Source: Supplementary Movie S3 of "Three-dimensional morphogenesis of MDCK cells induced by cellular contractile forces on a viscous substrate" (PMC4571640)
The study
The authors culture MDCK cells (a canine kidney epithelial line) on matrigel, a viscous substrate. They vary the substrate's viscosity with a cross-linker, or treat the cells with drugs that affect myosin II activity, and examine the shape of the cell colonies and the behaviour of the substrate.

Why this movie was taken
It is the drug-treated member of a pair; the other movie shows untreated cells. Here the cells are treated with 10 µM Y-27632, a Rho-kinase inhibitor that promotes dephosphorylation of the myosin regulatory light chain. Latex beads (2 µm) are embedded in the matrigel to report its movement. Single panel, phase contrast, 10× objective, 37 °C. Cells are in greyscale; magenta spheres are software markers on tracked beads, and green lines are bead trajectories (1.5 h of displacement in the matching figure). The methods give one image every 5 min; no clock is printed. A white scale bar is drawn without a value (50 µm in the matching figure; not stated for the movie).

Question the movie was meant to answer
How do the beads in the matrigel, and the cell colonies on it, behave over time when Rho-kinase is inhibited?

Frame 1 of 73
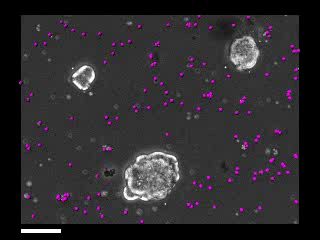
MDCK cells are kidney epithelial cells that hold together through E-cadherin junctions and grip matrigel, a laminin- and collagen IV-rich matrix, through integrins. Normally Rho-kinase keeps myosin II active by phosphorylating its regulatory light chain and restraining the phosphatase that removes that phosphate. Active myosin tightens actin along the junctions and colony edge, and pulls on the matrix through the adhesions. Because matrigel is viscous, sustained pulling can make it flow rather than just stretch and hold, so the embedded beads report how colonies move their substrate. Y-27632 weakens this motor, which tests how much bead movement and colony shape depend on contractility.

The cells now sit as three separate colonies: a small cluster of a few cells, a compact rounded one, and a large one. Phase-bright edges suggest that all three are still thick and rounded up rather than spread flat. In the large colony, the marginal cells bulge individually, giving a scalloped outline with one lobe protruding; this could reflect weak tension around the rim, but cells beginning to spread would look similar. The beads lie scattered through the gel without trajectories yet, so this frame sets the reference positions and says nothing about force or flow.

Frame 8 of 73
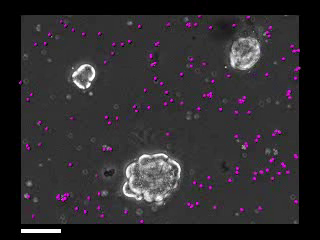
The two bigger colonies are probably starting to turn while the matrigel around them stays almost still. Over roughly 35 minutes, the large colony's outline and interior texture shift together clockwise by about 8-10°, and the compact colony's by about 10-15°, although it keeps a smooth oval outline. Shared turning needs cells that still grip one another and crawl. The small cluster does not clearly turn.

The large colony's marginal cells meanwhile round out into more distinct lobes with deeper clefts between them, and new bulges appear along its lower edge. The small cluster also gains a sharper notch between neighbours. Weak rim tension could let each cell's own surface tension and protrusion set its shape, but the untreated companion movie shows lobed, shifting outlines too, so scalloping alone does not report the drug.

The beads keep their pattern even beside the turning edges, with no inward stream and no swirl. Cells thus move and change shape without appreciable matrix flow, consistent with weak traction, though slow flow could still emerge.

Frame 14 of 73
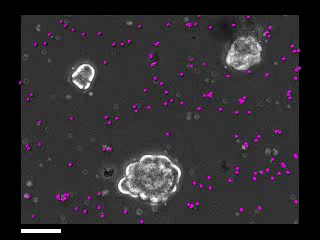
The large colony keeps turning clockwise, by another 8-10° in 30 minutes, and its cells rearrange at the rim without dragging the matrigel. Its protruding lobe is carried along the rim by about 7 µm and also reaches outward by some 3-4 µm (if the bar is 50 µm), so one marginal cell or small group of cells protrudes while the whole colony rotates. The two bulges at the top merge into one broad arc, so clefts can close as well as deepen.

The compact colony broadens and turns angular, mostly late in the interval, while its rim and interior also shift about 10° clockwise. The small cluster's notch becomes shallower, so scalloping there was not a lasting trend. Probably protrusion and coordinated crawling now shape these edges; weakened rim tension may contribute, although rearrangement at normal tension could also produce this.

The beads hold their positions even near the advancing lobe. Some markers vanish, but that is lost tracking, not matrix flow. After about 65 minutes, any net traction on the gel still appears too weak to make it flow appreciably.

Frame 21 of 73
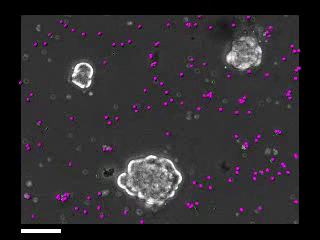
The large colony is probably turning as a group, still without making the matrigel flow. Every sector of its rim shifts clockwise by about 8-12°, and the interior texture turns with it, which local rearrangement of single cells would not produce. The protruding lobe gains little outward reach and is carried roughly 8-10 µm along the rim (if the bar is 50 µm). The broad upper arc divides into a small central bulge and a separate shoulder, so the merger I described was temporary.

The compact colony develops rounded marginal bulges too and creeps slightly clockwise, by about 5°. The small cluster regains a side notch and begins to tilt the other way, counterclockwise, by roughly 10°. Scalloping thus appears in all three colonies, consistent with weak rim tension but not specific to it.

Beads near the moving margin barely shift and show no inward stream. Probably the remaining actomyosin activity and actin-driven protrusion are enough to move cells together but not to sustain matrix flow, now about 100 minutes in.

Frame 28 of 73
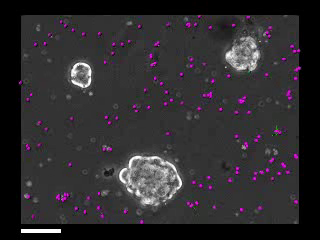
The large colony keeps turning clockwise, by another 8-10°. Its protruding lobe moves about 6 µm along the rim (if the bar is 50 µm), and the upper bulge, the opposite tip, the bright lower-edge mass and the interior texture all shift the same way, strengthening the group-rotation reading. In other work, freely expanding epithelial colonies rotate like discs, the outer and inner cells together, and MDCK cells do so in confined patterns (PMC9943890), so cohesion and motility probably survive this dose.

The compact colony also creeps clockwise, by roughly 5-10°, while the small cluster tilts counterclockwise by about 10°. The rim is remodelled during the turning: the large colony's upper bulge flattens, the adjoining shoulder smooths into a long slope, and the lobe narrows at its base. The small cluster loses its side notch, while the compact colony gains a lower cleft, so scalloping remains transient.

Beads beside the turning edges are neither drawn inward nor swept around with them. The cells apparently slip or renew their grip without moving the gel appreciably, even after about 135 minutes. The jagged tracks far from the colonies are probably identity swaps between neighbouring beads.

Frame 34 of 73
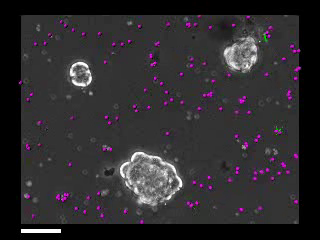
The large colony still turns clockwise, but more slowly and unevenly. The protruding lobe advances another 5-6 µm (if the bar is 50 µm), mostly early in the interval, and the bright lower-edge mass follows, while the opposite tip nearly stays put; the lobe side of the rim shifts about 6-10°, the tip side only about 3°. Some cells probably hold or regrip while their neighbours move. The smooth slope above the tip breaks into separate bulges with a new notch, and the upper bulge pushes outward. Cells arriving behind the stalled tip are probably crowding there, with too little rim tension to flatten them.

The compact colony keeps turning clockwise, by about 10-15°, while it closes its lower cleft and smooths its right side. The small cluster becomes pinched on both sides and tilts a little further counterclockwise. Colonies therefore turn in opposite senses while scalloping remains reversible.

Neighbouring beads still hold their places after about 165 minutes. The track beside the compact colony is probably an identity swap, since it appears abruptly while those beads keep their positions. Cell movement thus continues without appreciable matrix flow.

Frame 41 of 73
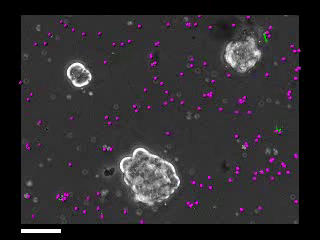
The large colony's turning fades, to about 5°, and its cells begin extending toward one side instead. The protruding lobe and the upper bulge both push outward, mostly later in the interval, by about 4-6 µm if the bar is 50 µm, and a deep cleft remains between them. Meanwhile the opposite tip rounds off and retracts by about 3 µm, and the bulges behind it flatten into a smoother arc. This weakens my crowding idea, since cells piling up behind a stalled tip should have stayed bulged. Probably protrusion and residual contraction vary locally, so some cells extend while others are drawn in.

The small cluster's long axis tilts counterclockwise by another 10-20°, and a sharper cleft leaves it two-lobed. The compact colony turns about 15° clockwise, as it loses one side bulge and gains another on the far side. Opposite senses suggest that the colonies move independently rather than ride a shared matrix swirl.

Beads beside all three colonies stay within about a bead's width of their earlier positions, even at roughly 200 minutes, so movement still proceeds without appreciable matrix flow.

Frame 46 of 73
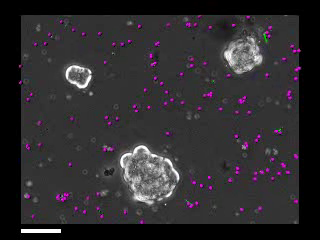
The small cluster turns faster, counterclockwise by about 15-20° in 25 minutes, and becomes three-cornered. The third lobe is probably not a new cell squeezing out: the arc between two notches on its flank is carried around toward the top and rounds up as the notches beside it deepen. Probably a marginal cell bulges through a weakly tensioned edge while the group crawls around, although one cell's own protrusion would look alike.

In the large colony, turning has stopped. The upper bulge extends another 3-4 µm (if the bar is 50 µm), and the neighbouring lobe broadens while the cleft between them persists, so the colony now lengthens on this side. On the opposite flank, the smooth arc divides into two bulges around a new notch, so flattening there was temporary. The compact colony's side bulges become more distinct, and its texture shifts slightly clockwise.

Beads beside these active edges still hold position within about a bead's width at roughly 225 minutes. Local protrusion and crawling apparently need little net matrix pulling, consistent with reduced myosin activity.

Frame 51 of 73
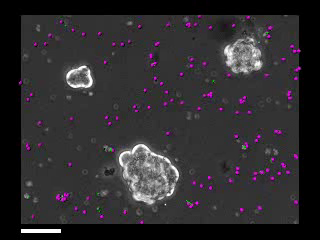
The small cluster keeps turning as a unit: over about 25 minutes, all three lobes shift counterclockwise together, by roughly 25-30°, with the clearest change midway. The lower lobe swings sideways, the side lobe rises and sharpens, and the third sinks. Such turning requires cells that still cohere and crawl, so reduced Rho-kinase activity hasn't abolished either.

In the compact colony, marginal cells bulge out around much of the rim, giving it a rosette outline, its strongest scalloping so far, and its two bright side bulges shift clockwise with it by roughly 10°. Probably weak rim tension lets individual cells round outward.

The large colony no longer turns but keeps lengthening: its two neighbouring lobes advance by about 2-4 µm (if the bar is 50 µm) while their cleft persists. In a small clump of beads just ahead of the protruding lobe, the bead nearest the cell now shifts about 2 µm toward it, opposite to the lobe's advance. This is the first hint that the lobe pulls locally on the gel, though a shift this close to a bead's width needs confirming.

A particle right beside the turning cluster isn't swept along, and most other beads hold position at roughly 250 minutes, so even coordinated turning produces no general matrix flow.

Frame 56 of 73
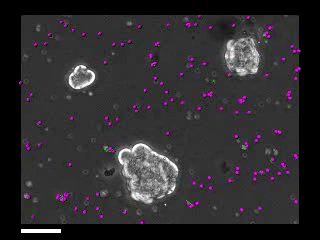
The small cluster keeps turning counterclockwise, by roughly another 20-30°. Its side lobe sinks to the bottom, the opposite lower lobe swings up to the flank, and the upper lobe shifts the same way, all while the three-cornered form persists. The cells therefore probably still crawl coherently through intact junctions.

The compact colony loses its rosette: it narrows and turns angular, mostly midway through the interval, as bulges along one flank merge into a smoother edge. Its bright corner bulges and interior texture shift clockwise by about 10-20°, so it is probably turning too, in the opposite sense.

In the large colony, the protruding lobe rises slightly and narrows at its base, while the opposite flank straightens into a smooth slope and draws in by about 2 µm (if the bar is 50 µm). Probably residual actomyosin tension can still straighten and retract parts of the rim, though cells spreading into the notches would also straighten it.

The bead nearest the lobe moves another 2 µm or so toward it, and three beads farther ahead begin to drift the same way by no more than about 1 µm. The lobe is therefore probably exerting weak, local traction. Elsewhere, including beside the turning cluster, beads stay put at roughly 275 minutes.

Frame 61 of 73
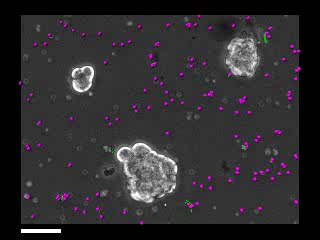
The small cluster keeps turning counterclockwise, roughly another 30-40°: its flank lobe swings up to the top, the former top lobe moves to the opposite side, and the lower lobe swings underneath. Clefts between the lobes sharpen as it turns, so the cells apparently crawl together while each still rounds outward, as weak tension across their shared edge would allow.

The compact colony keeps turning clockwise, by about 10-15°. Its lower corner bulge swings inward and down, and the opposite upper corner shifts the same way. In other work, free epithelial colonies turned clockwise and counterclockwise equally often (PMC9943890), so opposite senses side by side fit colonies that each choose a direction, and argue against a shared matrix swirl.

In the large colony, the protruding lobe pushes out about 2-3 µm (if the bar is 50 µm) and rounds up, while the opposite slope breaks into bulges, mostly late, so its straightening was temporary.

The displaced bead stays close against the lobe, and the three beads farther ahead are now about 1-2 µm nearer to it than at the start. The particle beside the turning cluster and most other beads stay put at roughly 300 minutes. The new track near the compact colony appears abruptly without matching bead movement, so it is probably an identity swap.

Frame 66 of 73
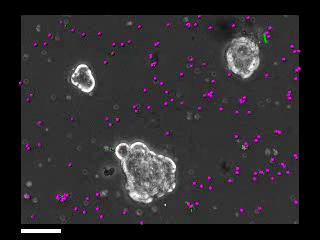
The small cluster carries on its counterclockwise turn, by roughly another 40-45°, but its cells now fit together more smoothly. The top lobe swings over the apex, its neighbour sinks to the side, and the lower lobe swings out, while the cleft between the first two fills in, leaving a rounded triangle. Cleft sharpening was therefore not a lasting part of the rotation. Probably the cells are pressing closer along their junctions or changing height, and crawling continues either way.

The compact colony rounds into an oval with one lower point and keeps turning clockwise, by about 10-15°. In the large colony, the protruding lobe moves up and outward about 4 µm (if the bar is 50 µm) and becomes almost spherical on a narrow neck. Weak rim tension could allow this, though rounding before division is possible; no division is visible.

The bead clump ahead of this lobe shifts about 1 µm toward it, and the three beads farther out creep the same way. Residual traction thus seems confined to the gel in front of the advancing lobe. The particle beside the turning cluster and other beads still hold position at roughly 325 minutes, so rotation continues without appreciable matrix flow.

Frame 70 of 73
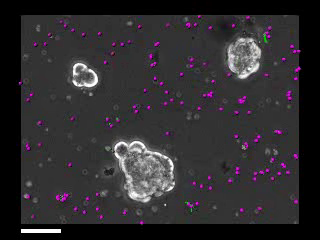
The small cluster keeps turning counterclockwise, by roughly another 20-25°, and its cells round apart again. Its lower lobe swings to the flank while the top lobe tips over the apex, and the cleft between them reopens from about midway, so the smoother fit I described last time was temporary. Cell-cell cohesion and coordinated crawling thus outlast repeated changes in surface shape.

In the large colony, the upper bulge rounds into a dome as a notch sharpens on its far side, while the adjoining scalloped slope smooths into one arc. The nearly spherical lobe stays attached, shifts outward about 2 µm (if the bar is 50 µm) and does not divide, which slightly favours weak rim tension over mitotic rounding. The opposite edge draws in by a similar amount, so the colony now leans toward the lobe. The compact colony regains side bulges and turns roughly another 10° clockwise.

The lobe now meets the displaced beads, the rest of the clump shifts another 1-2 µm toward it, and the three beads farther out move 1-2 µm the same way, leaving short tracks. Three neighbours moving together toward one lobe suggest real local pulling, though gel settling remains possible. The particle beside the turning cluster stays put at roughly 345 minutes, and flow elsewhere is not apparent.

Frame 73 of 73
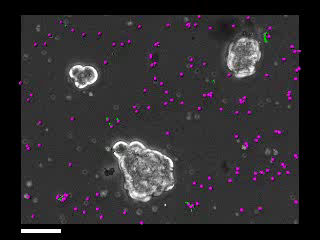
The small cluster keeps turning counterclockwise, by roughly 30° in 15 minutes: its top lobe slides down the flank, the neighbouring lobe rises, and the lower-flank lobe swings underneath. Its cells therefore probably still cohere and crawl together under Rho-kinase inhibition, as the clefts between them deepen.

In the large colony, the nearly spherical lobe loses its roundness without dividing. Its base broadens and its inner face blends back into the colony, mostly from midway. This further weakens mitotic rounding as an explanation and fits a reversible bulge at a weakly tensioned rim, although a change in cell height could contribute. The compact colony's lower point flattens into a squarer end as its outline turns about 5-10° further clockwise.

After about six hours, most beads still hold position, but the three beads ahead of the large colony's lobe move another 1 µm or so toward it. Matrix flow is therefore slight and local rather than absent. In the untreated companion movie, beads typically move about 4-5 µm every 90 minutes and stream toward colonies, against 0.2-0.4 µm here. Probably this motility needs less sustained pulling than matrigel flow does, and lowered myosin activity is the likely reason for the still gel, although neither movie measures it.

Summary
MDCK colonies grip matrigel through integrins and hold together through E-cadherin junctions. Myosin II normally tightens the colony rim and pulls on the gel; Y-27632 weakens it by blocking Rho-kinase. Here, cells keep moving together but the gel scarcely flows.

All three colonies probably rotate. The large one turns clockwise from the start, by about 45° in all, slows from about 135 minutes and stops by about 200. The compact one turns clockwise, by roughly 120° over the whole movie. The small cluster begins to tilt counterclockwise after about 65 minutes and accelerates, with more than half a turn by 360 minutes. Marginal bulges and clefts keep appearing and smoothing away throughout.

As its turning fades, the large colony extends toward one side: from about 200 minutes its lobed edge advances about 19 µm (if the bar is 50 µm) and the opposite edge retracts about 7 µm. One lobe rounds up between about 300 and 345 minutes, then begins to merge back without dividing.

Most beads hold position. The exceptions are a clump and three beads ahead of the advancing lobe, which move toward it from about 225 minutes.

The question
Under Rho-kinase inhibition, the beads stay nearly still while the colonies rotate and change shape. Tracked beads move about 0.2-0.4 µm per 90 minutes (median), with no net inward component; the untreated companion movie gives about 4-5 µm by the same measure, with beads streaming toward colonies. The long tracks here look mostly like identity swaps. No colony spreads flat, although all three outlines enlarge somewhat.

The pair therefore supports loss of contractility as the likeliest reason that the matrigel stops flowing. It remains an inference: one field per condition, no myosin readout and no force measurement. Lobed outlines occur in the untreated movie too, so scalloping alone does not show weak rim tension.

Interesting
Neighbouring colonies rotate in opposite senses without stirring the gel (frames 1-73). Rim outlines and interior texture turn together, so I am fairly confident, though unlabelled cells could trade places. In other work, free epithelial colonies rotate in either sense, and more slowly when larger (PMC9943890), as here. Coordinated crawling may need less myosin than gel flow does. Nuclear tracking would test the rotation; blocking E-cadherin or Arp2/3 would test the mechanism.

The gel does move in front of the large colony's lobe. The nearest bead shifts about 4 µm toward the lobe (frames 46-56), the rest of its clump by about 4 µm (mostly after frame 61), and three beads farther out by about 4-6 µm, mostly after frame 61. Beads elsewhere, including beside the turning cluster, do not. Residual local traction by the extending side is likely, with moderate confidence; gel settling is the alternative. Adding blebbistatin, detaching the cells and tracking beads in depth could distinguish these.

One marginal lobe becomes nearly spherical on a narrow neck, then loses its roundness (frames 61-73). Locally weak cortical tension could explain it; confidence is low to moderate, since cell height could contribute. Imaging actin, phosphorylated myosin light chain and chromatin would separate this from a large bleb or mitotic rounding.

